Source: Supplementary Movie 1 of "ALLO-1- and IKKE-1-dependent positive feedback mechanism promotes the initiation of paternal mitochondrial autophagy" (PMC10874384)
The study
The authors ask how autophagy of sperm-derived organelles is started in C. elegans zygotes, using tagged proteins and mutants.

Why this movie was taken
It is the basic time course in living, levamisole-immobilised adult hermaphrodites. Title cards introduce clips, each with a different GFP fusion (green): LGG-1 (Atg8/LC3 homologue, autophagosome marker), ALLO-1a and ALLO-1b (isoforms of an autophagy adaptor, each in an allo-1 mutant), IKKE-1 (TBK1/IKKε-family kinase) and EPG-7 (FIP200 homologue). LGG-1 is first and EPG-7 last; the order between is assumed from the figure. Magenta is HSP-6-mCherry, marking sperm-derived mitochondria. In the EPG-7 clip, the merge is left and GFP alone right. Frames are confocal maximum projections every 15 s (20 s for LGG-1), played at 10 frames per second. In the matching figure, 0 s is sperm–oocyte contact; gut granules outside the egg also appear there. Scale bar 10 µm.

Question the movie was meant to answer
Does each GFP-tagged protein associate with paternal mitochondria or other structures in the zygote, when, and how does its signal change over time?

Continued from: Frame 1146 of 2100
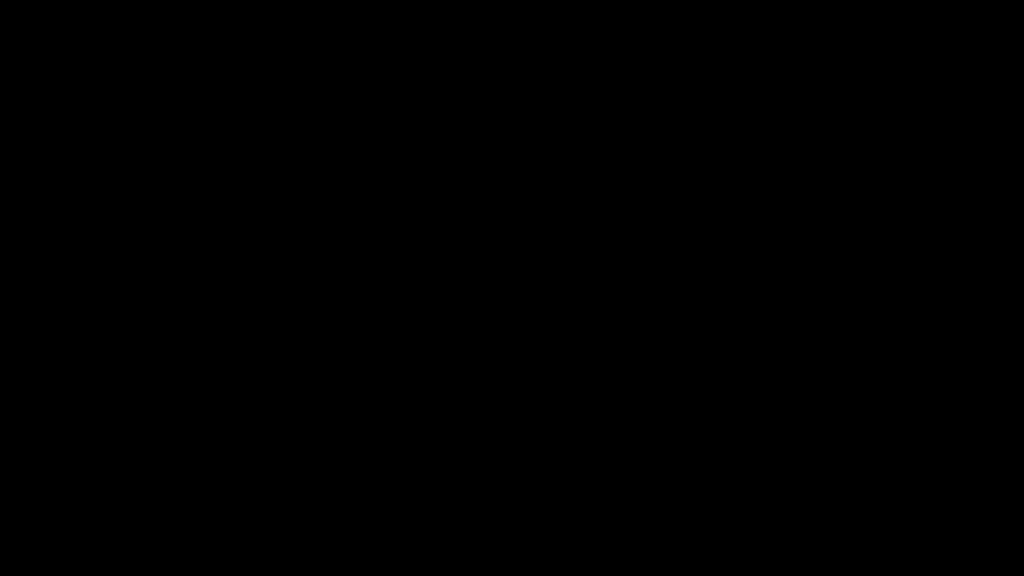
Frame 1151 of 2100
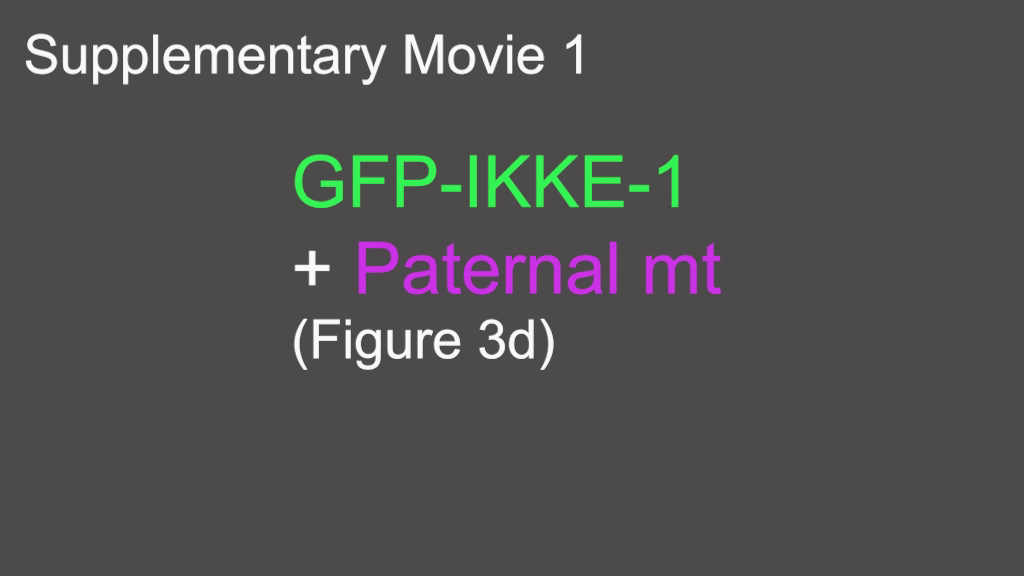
No zygote is in view yet: the movie has moved to the GFP-IKKE-1 title card, which confirms that the kinase comes next but says nothing about when it reaches the sperm's contents.

Besides timing, the pattern will matter. TBK1-family kinases in other cells are activated when they are crowded together and phosphorylate one another. A diffuse kinase that condenses into a few bright patches on the HSP-6 cluster would therefore fit local activation by clustered ALLO-1, without proving it. A weak, even coat would fit simple binding better. If IKKE-1 also gathers beside HSP-6, as ALLO-1 did, it probably follows the adaptor rather than mitochondria as such. IKKE-1 that keeps brightening after arrival would suggest reinforcement between kinase and adaptor, although ALLO-1 is not labelled in this clip.

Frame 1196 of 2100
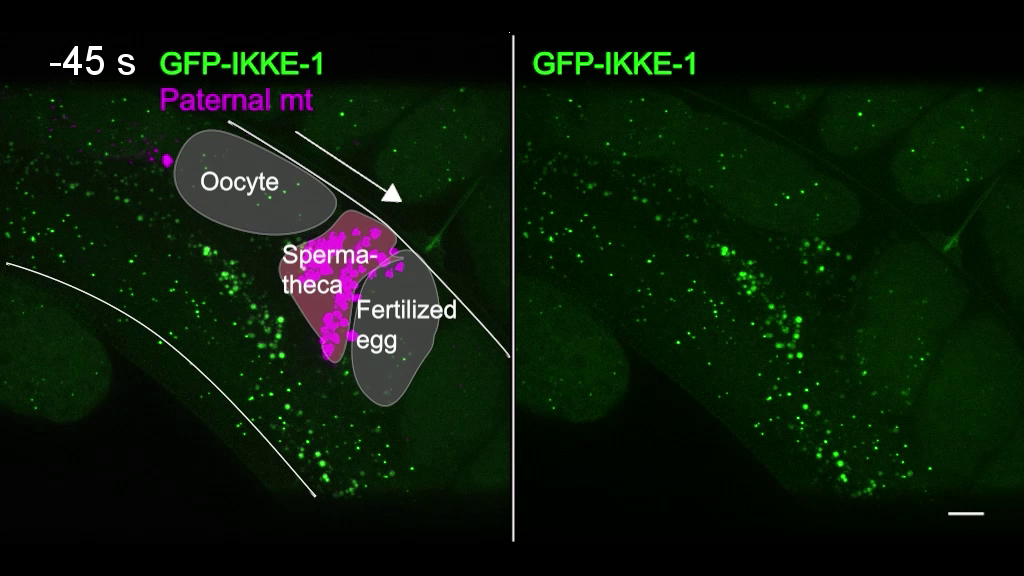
Before sperm contact, the oocyte already holds its own supply of IKKE-1, mostly as weak diffuse signal with a few small puncta, so the kinase does not have to be made after fertilization. At -45 s it lies just ahead of the HSP-6-packed spermatheca, with no local IKKE-1 concentration at its leading end.

The fertilized egg beyond has no obvious IKKE-1 cluster and only a few small spots, unlike the older eggs in the adaptor clips, which carried conspicuous ALLO-1. IKKE-1 may therefore be recruited more weakly or briefly than its adaptor, but this egg's age is unknown and its cargo may lie outside the imaged depth. The HSP-6 bodies at its edge are probably sperm outside it.

The many larger bright granules outside the eggs are probably gut granules. Some overlap the spermatheca in projection, so they do not show that sperm carry IKKE-1, and could obscure faint early recruitment there.

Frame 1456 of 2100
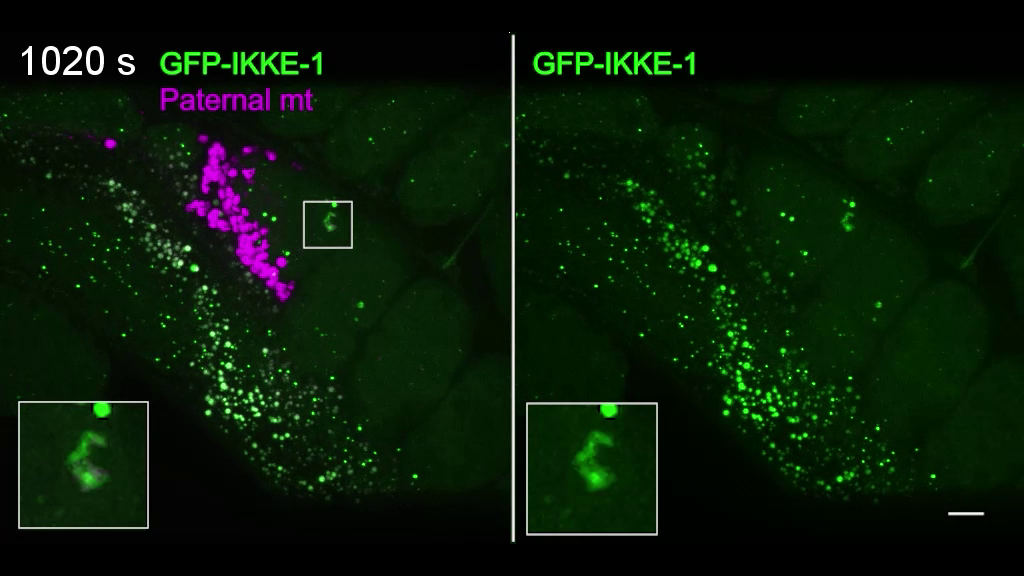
The zygote brings IKKE-1 to its sperm cargo almost as soon as ALLO-1, so kinase recruitment is probably not what delays dense LGG-1. No local IKKE-1 is visible at sperm contact, but by 30 s a faint patch overlaps one HSP-6 body while neighbouring sperm show none, arguing against bleed-through. It then builds steadily: bright IKKE-1 spots and arcs surround and partly overlap compact HSP-6 by 360 s, when LGG-1 had only its first small spots in another zygote, and reach a first peak near 420 s. Such local crowding fits kinase activation on clustered adaptor, without proving it, and leaves phosphorylation or membrane assembly as the likelier slow steps.

IKKE-1 becomes dim and ring-like from about 570 to 690 s, then returns as a denser mass, at least as bright as the first peak, at 810–840 s and stays strong to 990 s before fading again by 1020 s. The cargo's HSP-6 weakens in the dim periods too, so the cluster probably leaves the imaged depth and comes back, and this does not show kinase release. A few IKKE-1 spots beside the mass lack obvious HSP-6.

The cargo moves about 14 µm between 690 and 1020 s while the sperm outside shift little, suggesting transport within the egg.

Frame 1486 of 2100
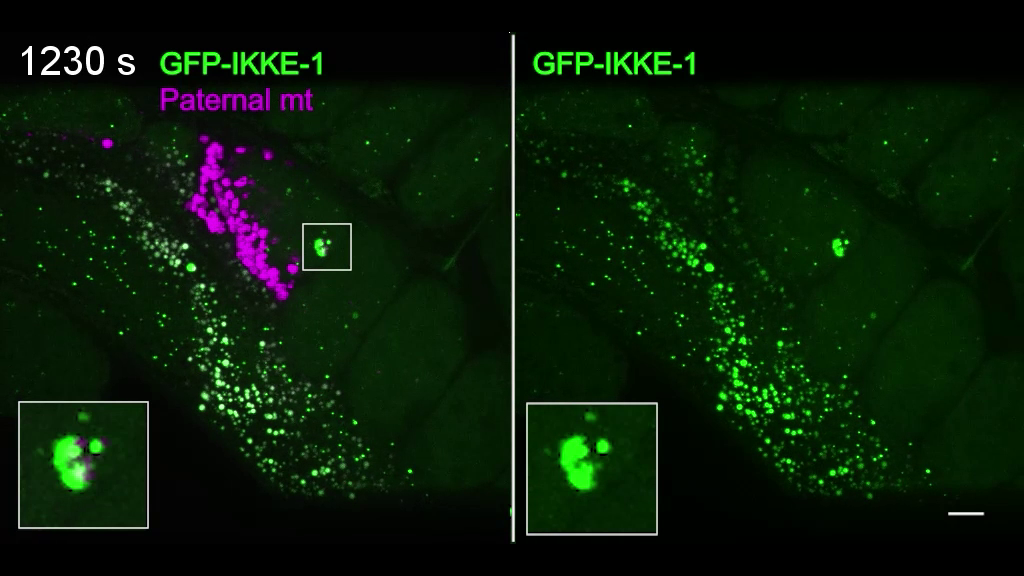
The zygote keeps IKKE-1 on its sperm cargo for at least 20 minutes, so the kinase is not just an early pulse before membrane forms. The cluster is faint and loose at 1050–1080 s, then brightens from about 1140 s into a dense, coarse mass by 1200–1230 s, with weak HSP-6 still inside it and along one edge. So rapid a recovery most likely reflects the cargo rising back into the imaged depth, although renewed recruitment or coalescence could contribute. At about this age LGG-1 was dense in another zygote, so the kinase may still act during membrane assembly.

The cargo first moves toward the spermatheca, then turns back by roughly 9 µm, while the sperm outside barely shift. This fits meiotic cytoplasmic streaming, which in C. elegans zygotes carries sperm contents over long distances and depends on microtubules and kinesin-1 (PMC11288632). The bright HSP-6 body it briefly touches stays behind, so that is probably a sperm outside the egg.

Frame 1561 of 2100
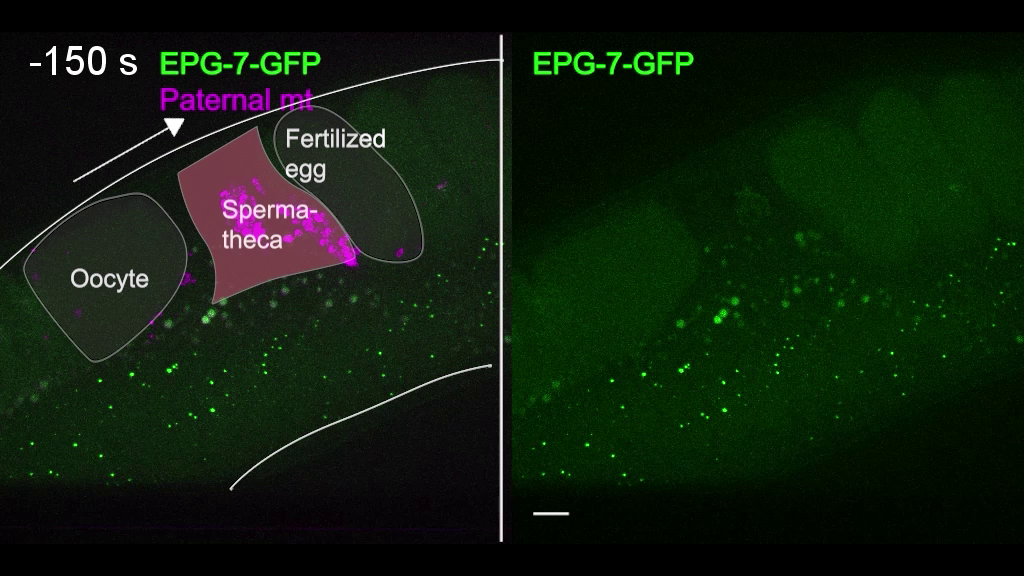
Before fertilization, this new oocyte already holds EPG-7 spread through its cytoplasm, with almost no clear puncta, so a maternal supply seems ready but not assembled at any site. At -150 s it still sits outside the spermatheca, where the dense HSP-6-positive sperm show no matching EPG-7. The fertilized egg beyond also has only diffuse EPG-7. One HSP-6 body at its edge lacks EPG-7, but could be a sperm outside it, so this does not rule out recruitment to entered mitochondria. The larger granules below the spermatheca are probably gut granules, and the small spots outside these eggs say nothing about sperm cargo.

In mammalian cells, FIP200 brings the ULK1 kinase complex to cargo. In C. elegans, ALLO-1 binds EPG-7, and without EPG-7 no LGG-1 reaches paternal mitochondria (PMC13276154). EPG-7 on the cluster well before 320 s would place it with ALLO-1 and IKKE-1, ahead of the first LGG-1 spots; arrival only around then would make it a candidate slow step.

The IKKE-1 clip held at 1230 s and ended, leaving its cargo's fate open.

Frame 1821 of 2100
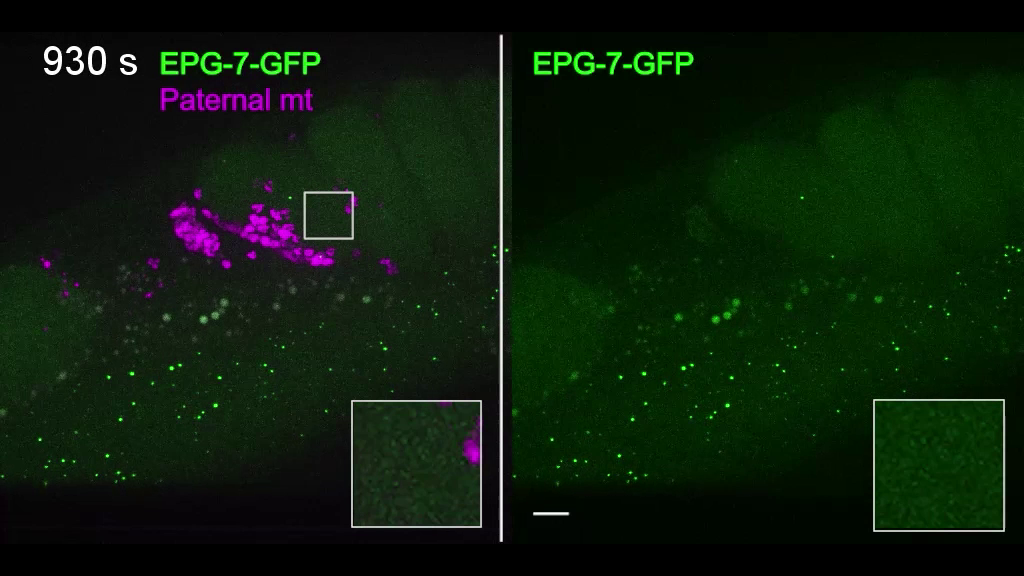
The zygote recruits EPG-7 to its sperm cargo early, before the first LGG-1 spots seen in another zygote. No local EPG-7 is visible at sperm contact, but by 60 s a faint patch sits against an HSP-6 body at the sperm-packed end, and by 180–210 s it is a clear, mottled cluster among HSP-6. Once past the sperm, from about 330 s, EPG-7 forms a ring of patches several micrometres across around weak HSP-6, brightest near 480 s, with small satellite puncta lacking obvious HSP-6, perhaps on membranous organelles. EPG-7 arrival is therefore unlikely to be what delays dense LGG-1; later assembly on this scaffold, or membrane supply, is more likely.

From 630 s the cluster dims, and it is out of sight from 720 to 930 s while diffuse EPG-7 holds steady, arguing against general bleaching. The HSP-6 among the patches fades together with it, and no entered cluster of either marker is visible at 930 s, so the cargo more probably left the imaged depth than shed its scaffold. The older egg also lacks EPG-7 clusters, which would fit a transient role, but its age is unknown.

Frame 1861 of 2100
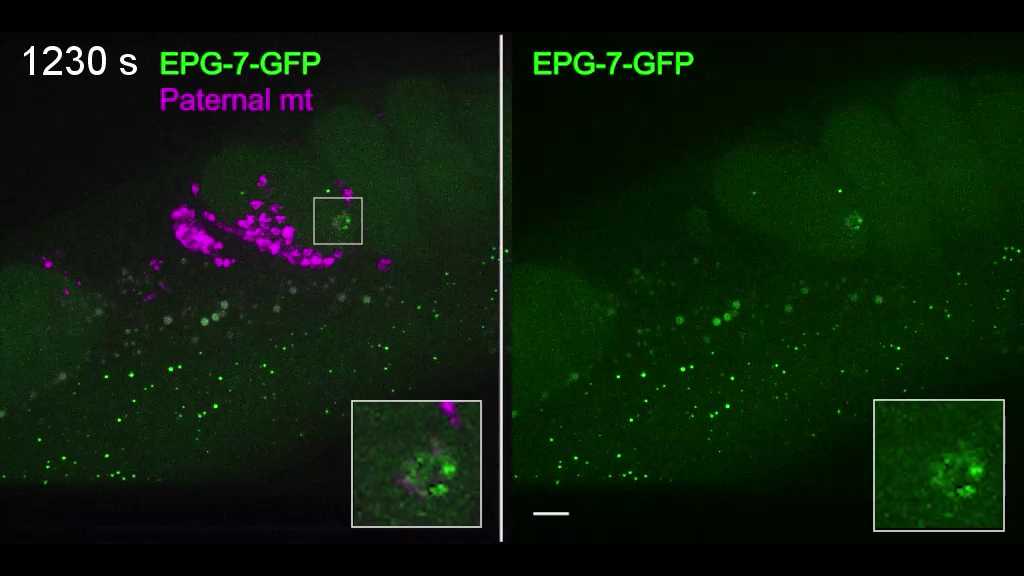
The zygote still has EPG-7 on its sperm cargo at 20 minutes, so the empty view at 930 s was not lasting loss of the scaffold. EPG-7 and its HSP-6 partners stay out of sight through 1050 s, then return together: faint patches at 1080 s become a bright, broken ring about 5 µm across by 1110–1140 s, with weak HSP-6 among the patches and at their edge. Such a joint return fits the cargo leaving and re-entering the imaged depth better than release and rebinding.

The ring is probably several organelles, each carrying local EPG-7 sites, rather than one autophagosome. LGG-1 was dense at a similar age in another zygote, so EPG-7 may stay through membrane assembly. Its dimming by 1230 s could mean partial release or another change in depth.

From 1080 to 1170 s the cluster moves roughly 7 µm away from the spermathecal sperm, which barely shift, consistent with streaming inside the egg.

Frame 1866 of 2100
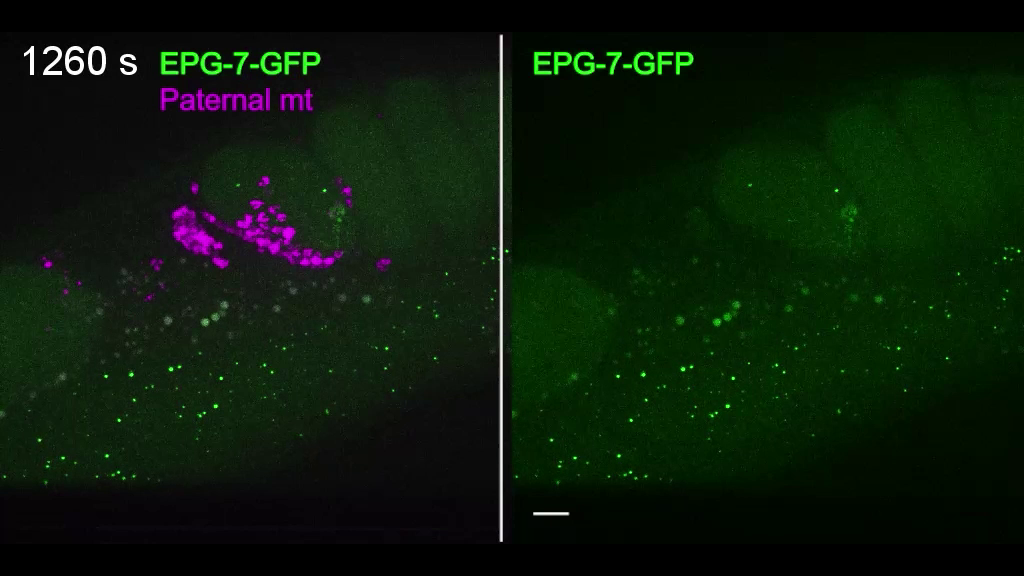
The zygote still holds EPG-7 on its sperm cargo at 1260 s, but the signal is weaker and more evenly spread. The two brightest patches seen at 1230 s have faded, leaving a small, rounded, mottled cluster with only faint possible HSP-6. The egg's diffuse EPG-7 holds steady, so general bleaching does not explain this. Partial release of the scaffold is possible, but after the 930 s disappearance and return, a change in depth is at least as likely.

The cargo moves about 3 µm while the spermathecal sperm barely shift, again consistent with streaming. EPG-7 also appears in a narrow trail running about 10 µm from the cluster, and it resolves into separate small puncta: bright spots detected in and around this part of the egg roughly double within 30 s, while those outside do not increase. Streaming is probably pulling small organelles or scaffold patches away, the first hint here of the cargo loosening. Movement during stack acquisition could exaggerate the trail, so dispersal is likely but not established.

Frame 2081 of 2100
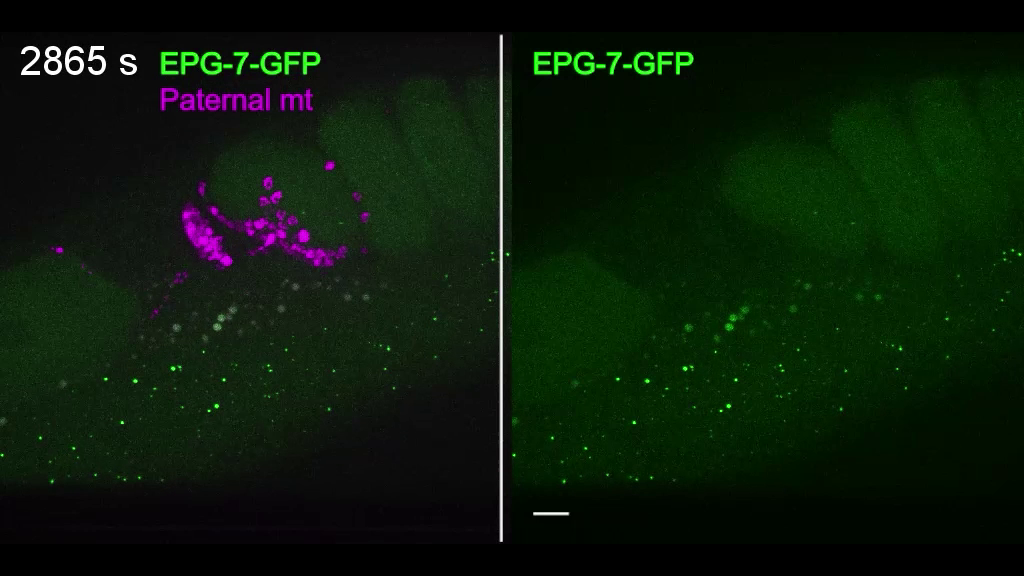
The zygote's EPG-7-bearing sperm organelles spread apart, and the scaffold signal then fades over about ten minutes. By 1290 s the rounded cluster has broken into many small puncta, and from 1320 to 1440 s these form two loose groups about 26 µm apart, one near the sperm and one across the egg, with few puncta between. The cytoplasm has probably carried pieces of the cargo in different directions. The group across the egg is nearly gone by 1500 s. Near the sperm, a small group of roughly half a dozen puncta is clear again from 1560 to 1710 s, then fades to traces by 1800 s.

After about 1830 s no cluster returns, only an occasional lone spot, a longer absence than the earlier temporary one, while diffuse EPG-7 persists. Release after autophagosome assembly would fit, but thinly spread cargo, depth changes and some bleaching could also hide weak spots. HSP-6 at the scattered puncta cannot be told from the faint dual-channel signal of puncta outside the egg, so neither their identity nor digestion is shown.

The cell across the sperm-filled spermatheca, probably the next oocyte, extends roughly 8 µm toward it and keeps EPG-7 diffuse, without visibly entering. This fits assembly requiring sperm cargo.

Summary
The C. elegans egg stocks its autophagy machinery before fertilization and assembles it on sperm organelles after they enter. Before contact (0 s), oocytes hold diffuse ALLO-1, IKKE-1 and EPG-7, with no local build-up where sperm will enter. Faint ALLO-1a, ALLO-1b and IKKE-1 appear at the sperm's HSP-6 mitochondria by 30 s, and EPG-7 by 60 s; all four are clear within about 210–300 s. LGG-1 follows: not concentrated at 260 s, tiny spots at 320 s, larger ones by 460–540 s and a dense mass by 740 s. The egg therefore probably marks cargo and gathers kinase and scaffold first, and the slower step is phosphorylation, membrane supply or LGG-1 lipidation, although this order compares different zygotes. The cargo moves as a compact unit for about 20 minutes. It then loosens: EPG-7 breaks into separated puncta at 1260–1440 s and fades by about 1830 s, and ALLO-1a puncta spread through the egg from about 1380 s. ALLO-1b and IKKE-1 were still clustered when their clips ended at 1230 s. Digestion was not shown.

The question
The movie answers much of it. Association with the paternal mitochondrial cluster is clear for all five proteins: LGG-1 (frame 311), ALLO-1a (646), ALLO-1b (1091, 1126), IKKE-1 (1456, 1486) and EPG-7 (1821, 1861). ALLO-1, IKKE-1 and EPG-7 arrive before the first LGG-1 spots; their order within the first minute is unresolved. ALLO-1b and IKKE-1 keep gaining after their first few minutes. Clusters of all five dim and return, usually with their HSP-6, so most of these dips are probably changes in imaged depth; EPG-7's final loss (2081) is the most convincing decline. Each protein also lies beside HSP-6 or in separate puncta, possibly on membranous organelles, but these were unlabelled. Fluorescent granules outside the eggs are probably gut granules.

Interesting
First, sperm organelles travel about 14–16 µm as one cluster in the ALLO-1b and IKKE-1 zygotes, and the IKKE-1 cluster reverses direction, while sperm outside barely shift. In other work, streaming that needs kinesin-1 moves sperm contents, and ataxin-2 holds them together (PMC11288632). I am fairly sure of the movement, less of the cause. Tracking cargo with yolk granules, with and without kinesin-1, would test this.

Second, the adaptors and kinase form patches and arcs around and between mitochondria, not even coats, and brighten over many minutes. This could be adaptor and kinase reinforcing each other. In the paper's Supplementary Movie 2, ALLO-1b still reaches the cargo without IKKE-1 but stays faint, whereas in the wild type it becomes bright by 300 s. That supports arrival without the kinase and growth with it, though only one zygote of each is shown. Super-resolution imaging with a membranous-organelle marker and a kinase-dead IKKE-1 would help.

Third, cargo seems to come apart at about 21–27 minutes in both zygotes filmed that long: ALLO-1a puncta in the egg rise about fourfold, and EPG-7 splits into two groups about 26 µm apart. This may mark the end of the tight sperm-organelle cloud seen during meiosis. Confidence is moderate, because depth changes could contribute and the scattered spots' identity is unknown; imaging with chromatin and both organelle markers would decide.

